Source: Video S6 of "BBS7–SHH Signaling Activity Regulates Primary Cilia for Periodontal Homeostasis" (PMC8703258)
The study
The authors compare human periodontal ligament from teeth with and without biting force, then use cultured cells to test the roles of the gene BBS7 and Sonic hedgehog (Shh) signalling in cell migration and blood vessel formation.

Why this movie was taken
It is one of three tubule formation assays (control, BBS7 knockdown, cyclopamine); by file number and the supplementary list this is the cyclopamine group, though no label in the frames names the treatment. Human umbilical vein endothelial cells (HUVECs) labelled with GFP (green, marks the cells) were seeded on Matrigel in a 96-well plate with cyclopamine (10 µg/ml), an Shh pathway antagonist that acts on Smo. Single panel, confocal imaging with a 10x/0.25 objective at 37°C and 5% CO2. Time 0 is set about 30 min after seeding. The printed clock runs from 0 to 1 day 0 h 3 min 44 s, about 15 min per movie frame. Scale bar 500 µm.

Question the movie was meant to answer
How do the endothelial cells arrange themselves on Matrigel over about a day when the Shh pathway is inhibited?

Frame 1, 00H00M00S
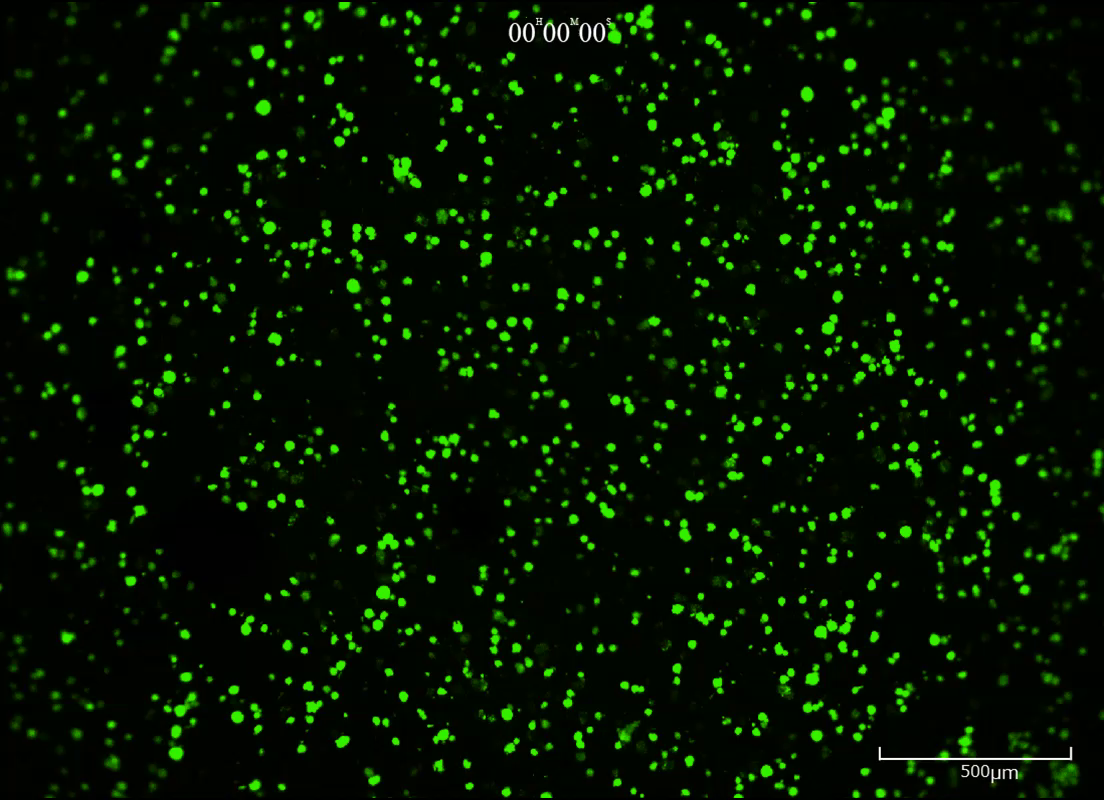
These are human endothelial cells from umbilical vein, marked with GFP and resting on Matrigel, a soft basement-membrane gel rich in laminin and collagen IV. On such gels endothelial cells normally grip the matrix through integrins, extend protrusions, pull on the gel and on each other, and within hours line up into cords joined by VE-cadherin contacts, enclosing cell-free meshes. This rearrangement depends mostly on migration and actomyosin traction rather than on division. Cyclopamine binds Smo, the membrane protein that relays Shh signals to Gli transcription factors and, in endothelial cells studied elsewhere, also to Rho-family GTPases that control actin. The test is therefore whether cells with Smo blocked can still spread, find neighbours, and build and keep a network.

About 30 minutes after seeding, the cells have not begun to organise. Nearly all are round and separate, with no clear protrusions, as expected of freshly detached cells whose cortical tension still outweighs adhesion. They lie scattered at random, with a few pairs and small clumps that probably settled together, and a sparser patch toward the lower left. Rounding this early says nothing yet about the drug. Blurred cells near the margins probably sit at a different height on a curved gel.

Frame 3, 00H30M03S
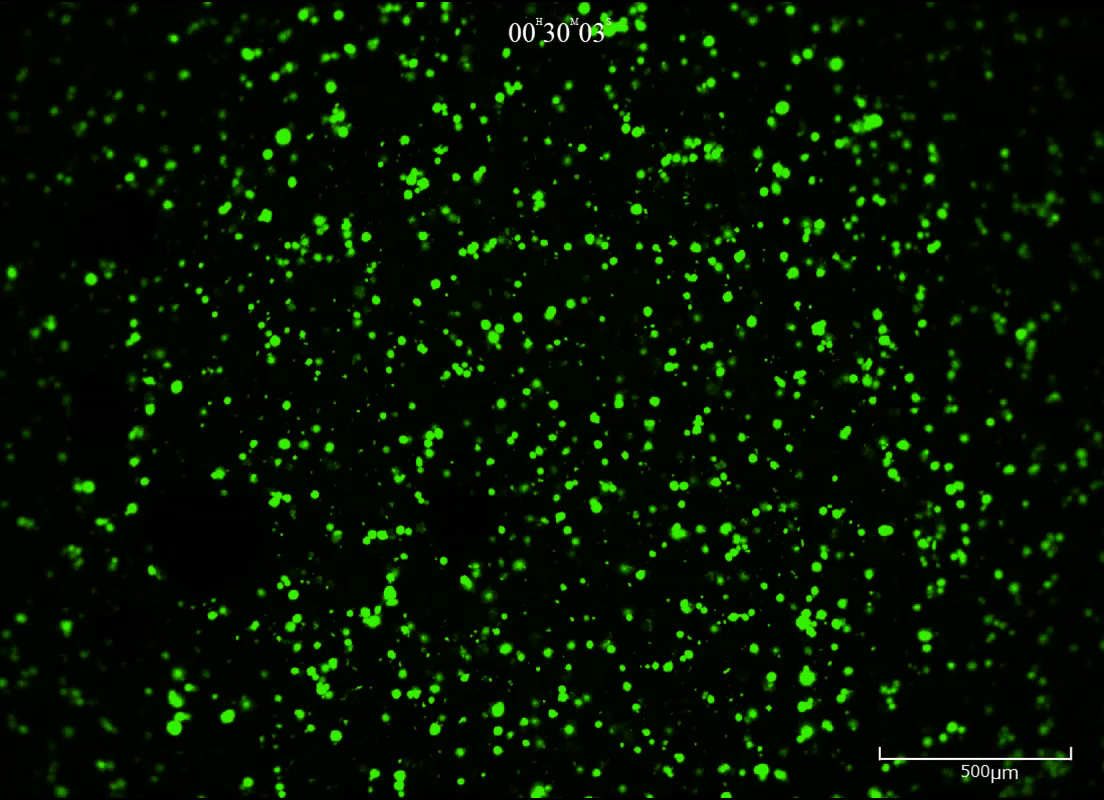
The endothelial cells are beginning to gather, but they have not yet spread or built cords. Most bodies stay round, while neighbours close up into pairs, compact clumps and a few short rows, leaving slightly clearer gaps; the number of separate bodies falls by roughly a sixth in 30 minutes. Cell division is too slow to explain the new groupings, and would raise the number. Gathering is local, because cells throughout the field also shift together in one direction by about 15 to 25 µm, mostly in the first 15 minutes, and that is drift of the dish or gel rather than migration. Beyond this drift the two sides approach each other by only about 10 to 15 µm, so early actomyosin traction through integrins could be compacting the Matrigel slightly, although settling of a warming, curved gel could do the same.

Many small GFP-positive specks now lie between the cells, especially centrally. They may be blebs, cell fragments or tips of fine protrusions, which this magnification cannot separate. Gathering has therefore started with cyclopamine present, but whether Smo inhibition delays spreading cannot be judged here.

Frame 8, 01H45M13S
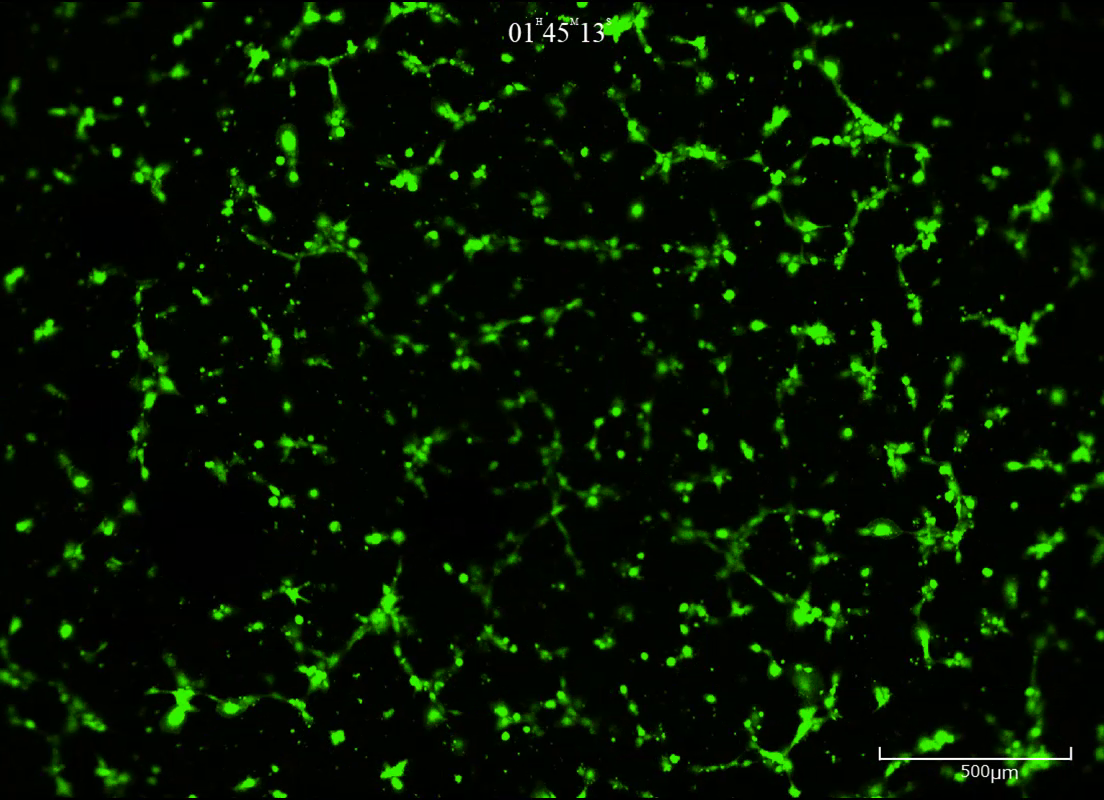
The endothelial cells have switched from loose gathering to spreading and joining, so the first cords are appearing despite cyclopamine. Up to about 1 hour most cells stay round while clumps tighten. Over the next half hour bodies elongate, clumps become star-shaped as they send out processes, and neighbours link into chains, some roughly 500 µm long. The last 15 minutes mainly extend and thin these links.

Several cords form where loose rows or clumps already lay, such as the column near the left margin, so cells are probably connecting with near neighbours. Integrin adhesion and actin-driven protrusion would explain the spreading. Actomyosin pull, perhaps guided by strained matrix between clumps, would draw cells into lines and widen the gaps.

The network is still fragmentary, with many isolated clumps and round cells and few closed meshes. Smo inhibition has therefore not prevented cord initiation, though it could still slow it or limit its extent.

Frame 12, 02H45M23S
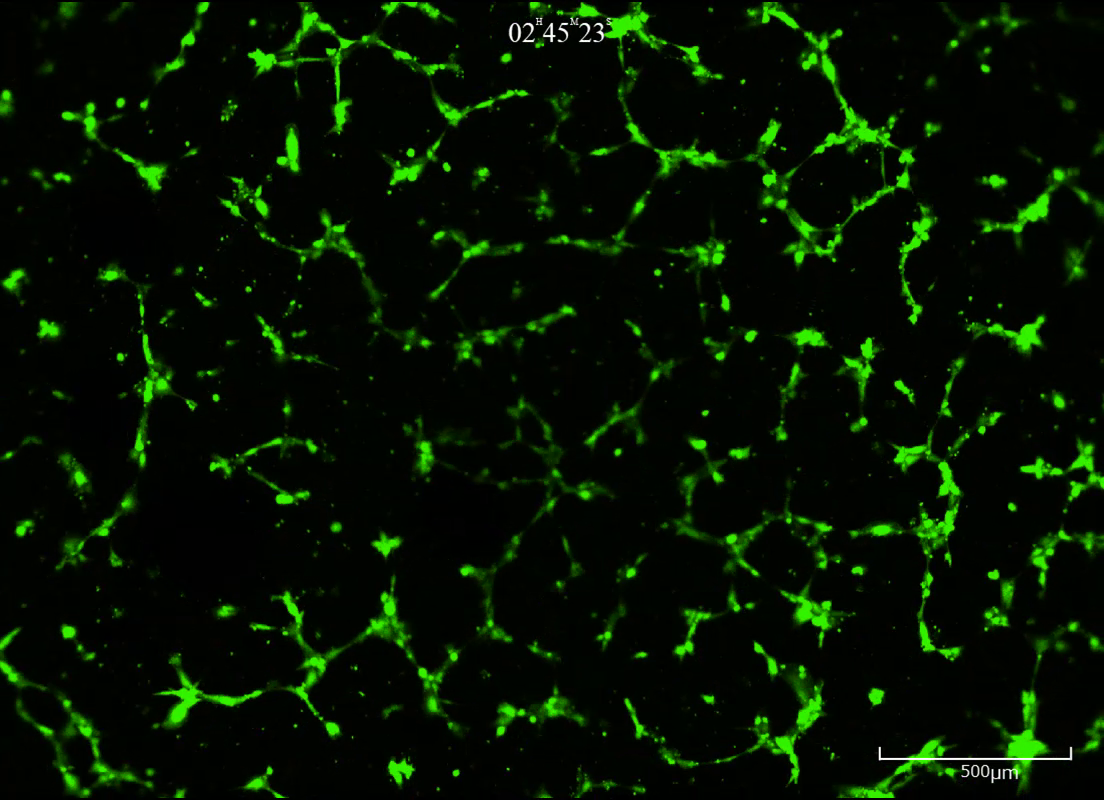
The endothelial cells are now linking separate chains into longer cords and closing the first clear mesh, so network assembly continues with Smo inhibited. In the upper right, two curved arms meet at about 2h15 to 2h30, enclosing a gap roughly 350 µm wide, and their junction then tightens. Nearby, the broken horizontal row becomes a nearly continuous cord about 700 µm long, and a formerly round cell stretches to bridge it to the cord above.

Many larger clumps stay near their earlier positions and act as nodes, while smaller groups between them elongate or join. Integrin-based spreading followed by VE-cadherin contact probably makes these bridges, and actomyosin tension would draw them taut. Fewer round cells and specks remain between cords. Many cells have probably been incorporated, but the specks' fate is unclear.

Many star-shaped clumps and dead-end branches remain unconnected. Without the control, this incompleteness cannot be assigned to cyclopamine rather than early time or local cell density.

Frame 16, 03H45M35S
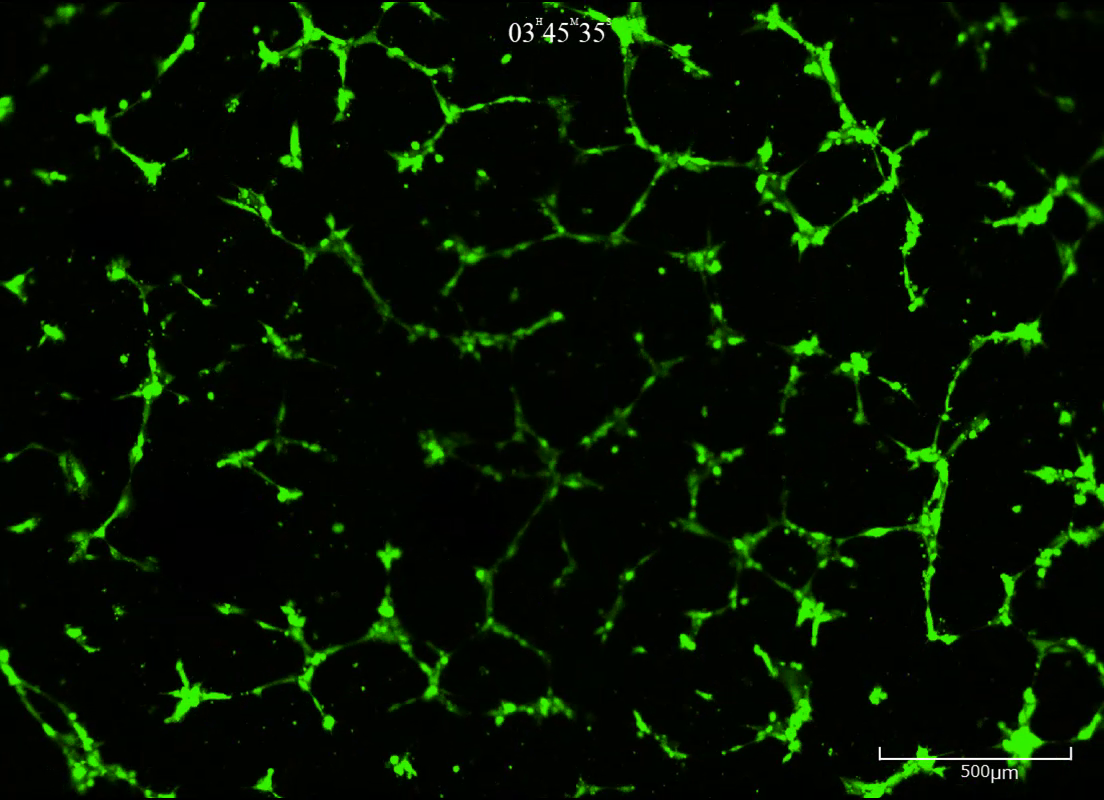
The endothelial cells are now consolidating what they built: tension straightens and thickens some cords, while weakly held links fail. At the right, the curved, partly split column closes its small gap and straightens into one taut cord. It also gains a continuous link to the small mesh on its inner side. Beside the upper-right mesh, a loose chain becomes joined by a fine process at around 3h15, and the mesh's inner strand draws toward its side wall.

Losses occur too. The horizontal cord that had become nearly continuous by 2h45 has separated from its right-hand clump, and gaps open in the left column, the lower-left chain and the lower central arc. Actomyosin pull, unequally opposed by cell-cell and matrix adhesion, could explain both outcomes: anchored bridges tighten, and thin ones snap or retract.

Cells treated with cyclopamine therefore still remodel actively, but the network remains open. Whether Smo inhibition weakens links cannot be judged here, since pruning is also common in untreated assays.

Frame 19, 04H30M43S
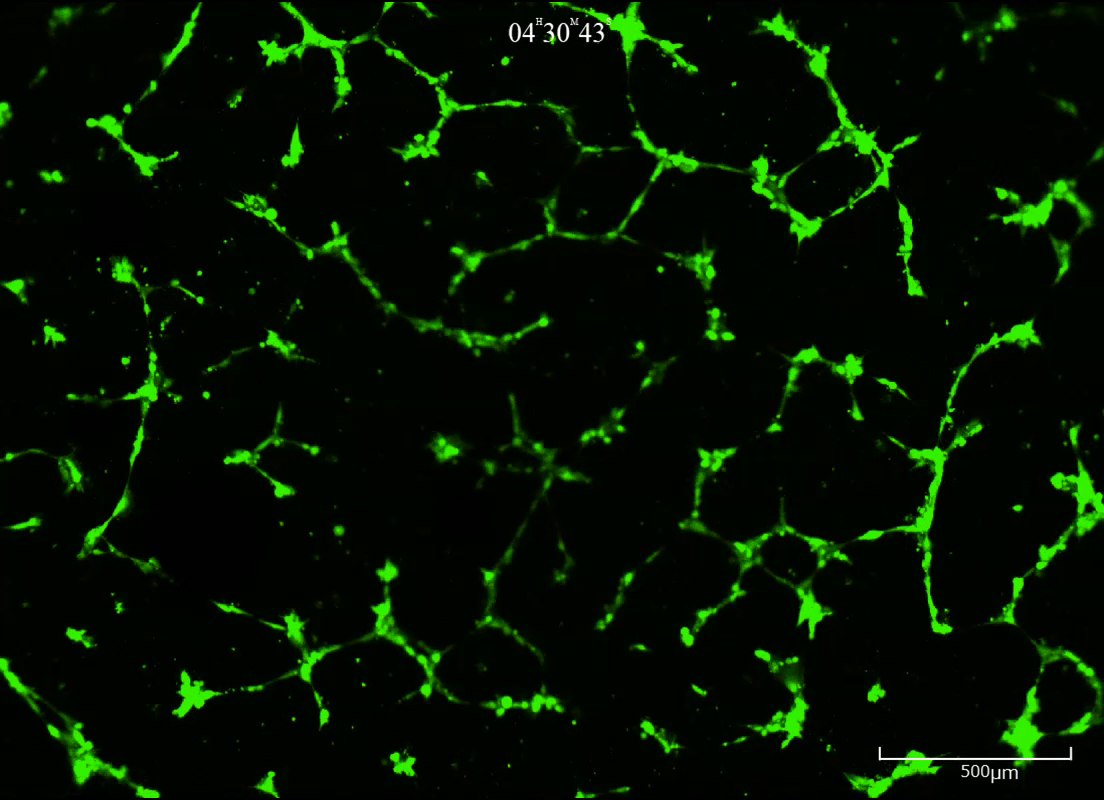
The endothelial cells are now mainly repairing and bridging short gaps, so connections grow although the large clumps hardly move. In the upper centre, neighbouring strands meet by about 4h15, closing a new mesh roughly 300 µm wide, while a fine process extends from its lower edge to the clump on its right. Two adjacent clumps inside the right-hand column also fuse by a short bridge. The lower-left star-shaped clump and the broken lower central arc gain nearly continuous links, so some earlier breaks were reversible.

Losses persist where cells are sparse. The oblique central chain splits into compact groups, and the thin link below the upper-centre clump disappears. Protrusions probably reach neighbours only over short distances, after which cadherin contacts let tension hold the cord. Unsupported cells instead retract toward their own clump.

Rearrangement is slower than during initial cord formation, and many islands remain. Cells with Smo inhibited can still form new junctions, but their efficiency cannot be judged without the control.

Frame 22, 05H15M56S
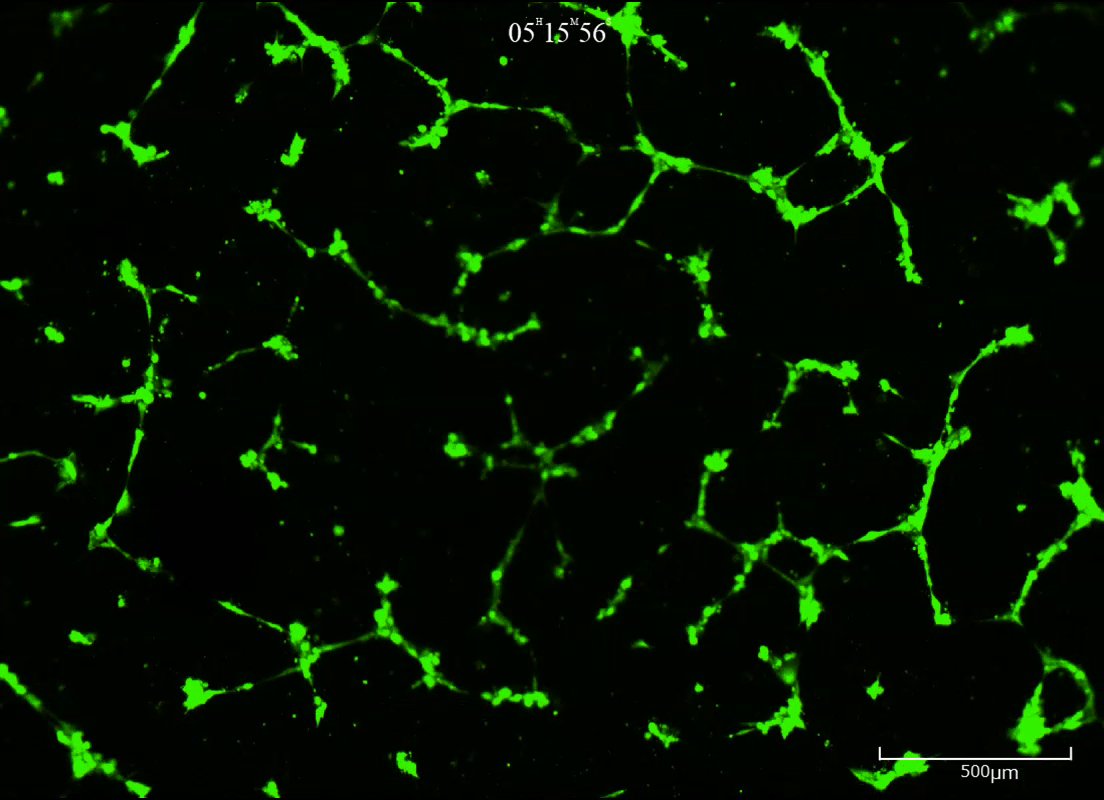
The endothelial cells are now contracting more than they extend, so local cords tighten while long, thin bridges fail. By about 5h00, the fine process from the upper-centre mesh to the clump on its right has parted, leaving a stranded fragment, and the mesh's left wall thins until it is barely traceable. The closure at 4h15 was therefore fragile. The thin connections of the lower central arc also break or fade.

Short gaps still close: the chain hanging from the upper-right mesh gains a continuous link, the two clumps below the upper-centre mesh join, and the oblique central groups draw back into contact with the star-shaped node.

Isolated cells and clumps shorten their processes and become compact, as does the spindle cell beside the right column. Without a neighbour to pull against, actomyosin tension probably outweighs their matrix adhesion. Bridges one cell thick may fail similarly. Smo inhibition could weaken protrusion, but sparse cells alone could explain this pattern.

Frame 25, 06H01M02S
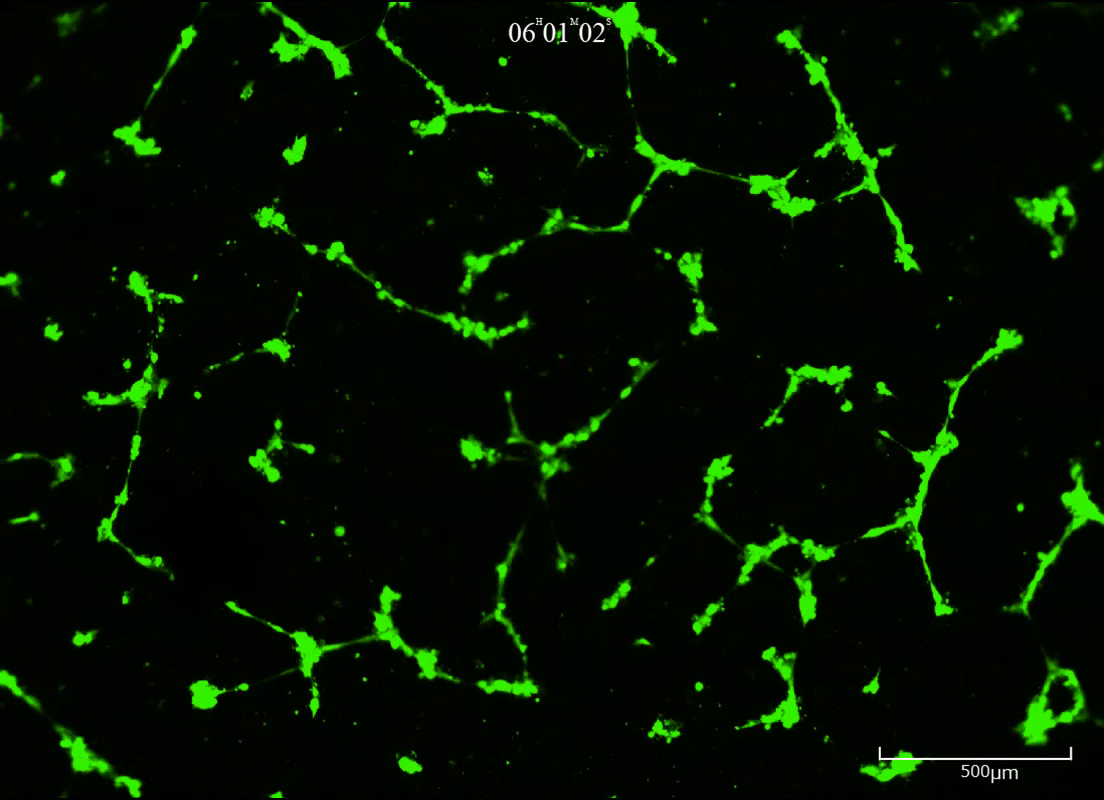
The endothelial cells are still contracting, and the network is becoming more compact and less connected. Cords shorten from both ends: the long arc below the upper-left clumps, the upper-right cord and the right column all pull their tips inward by roughly 15 to 40 µm. Several isolated round cells hardly move. This favours actomyosin tension passed along joined cells over wholesale shrinkage of the gel.

Meshes suffer most. The upper-centre mesh opens as its left wall disappears and the facing strands separate, while the upper-right mesh loses its thin upper side as its two inner clumps draw together. The small loop at the lower right narrows, a thin bridge beside it is lost, and the branch below the small right-centre mesh splits.

Repair is rarer: a short link at the end of the lower central arc becomes more continuous. Adhesion in the thin bridges probably cannot match the pull of thick nodes. Whether Smo inhibition contributes cannot be judged without the control.

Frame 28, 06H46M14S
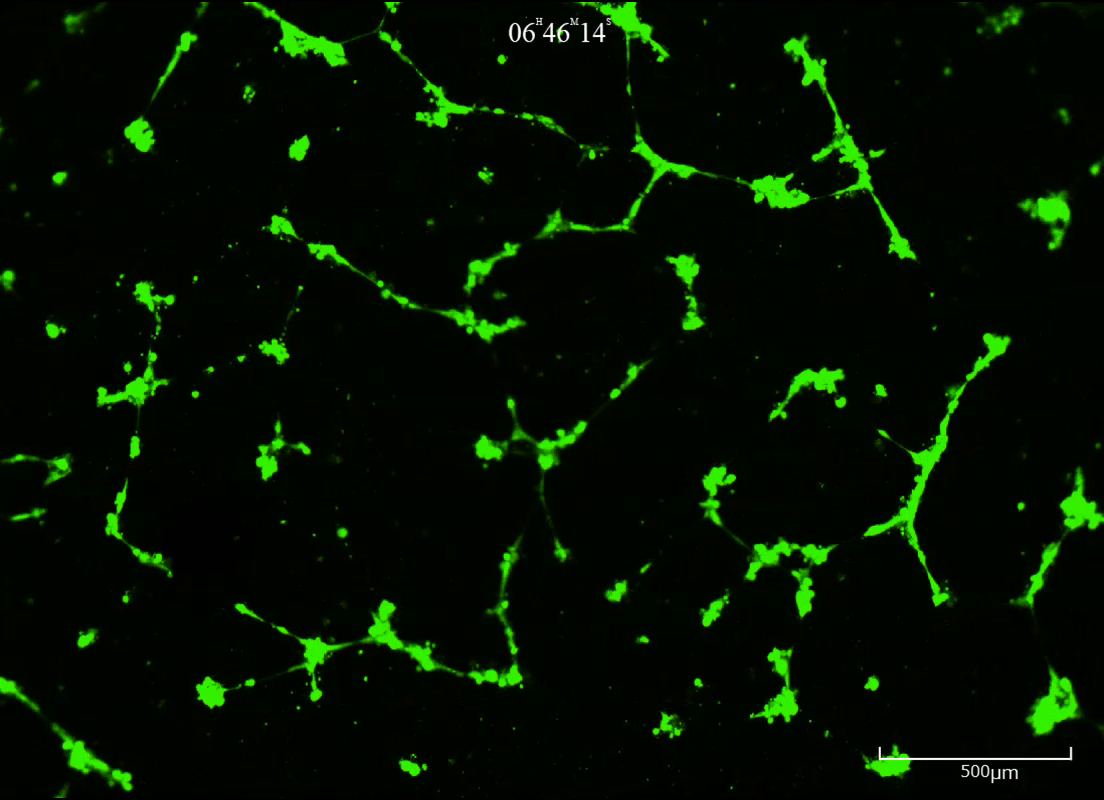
The endothelial cells are still contracting, and small loops are now collapsing into solid clumps while single-cell links thin or part. The loop at the lower right closes progressively until no clear opening remains, and the open clump near the right edge also fills in. Inside the right column, a bulging group is drawn into the cord, which becomes smoother and straighter. With little matrix adhesion holding small loops open, actomyosin tension and cadherin contacts probably favour compact aggregates.

Thin spans continue to fail: a gap opens in the lower left column, the small right-centre mesh loses its lower inner strand, and a nearby clump's long side process breaks into beads.

Some cells still connect. A fine process joins the upper-left clump to the neighbouring cord, and the central star gains a clearer link to the small cell below. The facing strands of the opened upper-centre mesh draw close again, perhaps through a faint bridge. Protrusive activity therefore persists under Smo inhibition, but local compaction dominates.

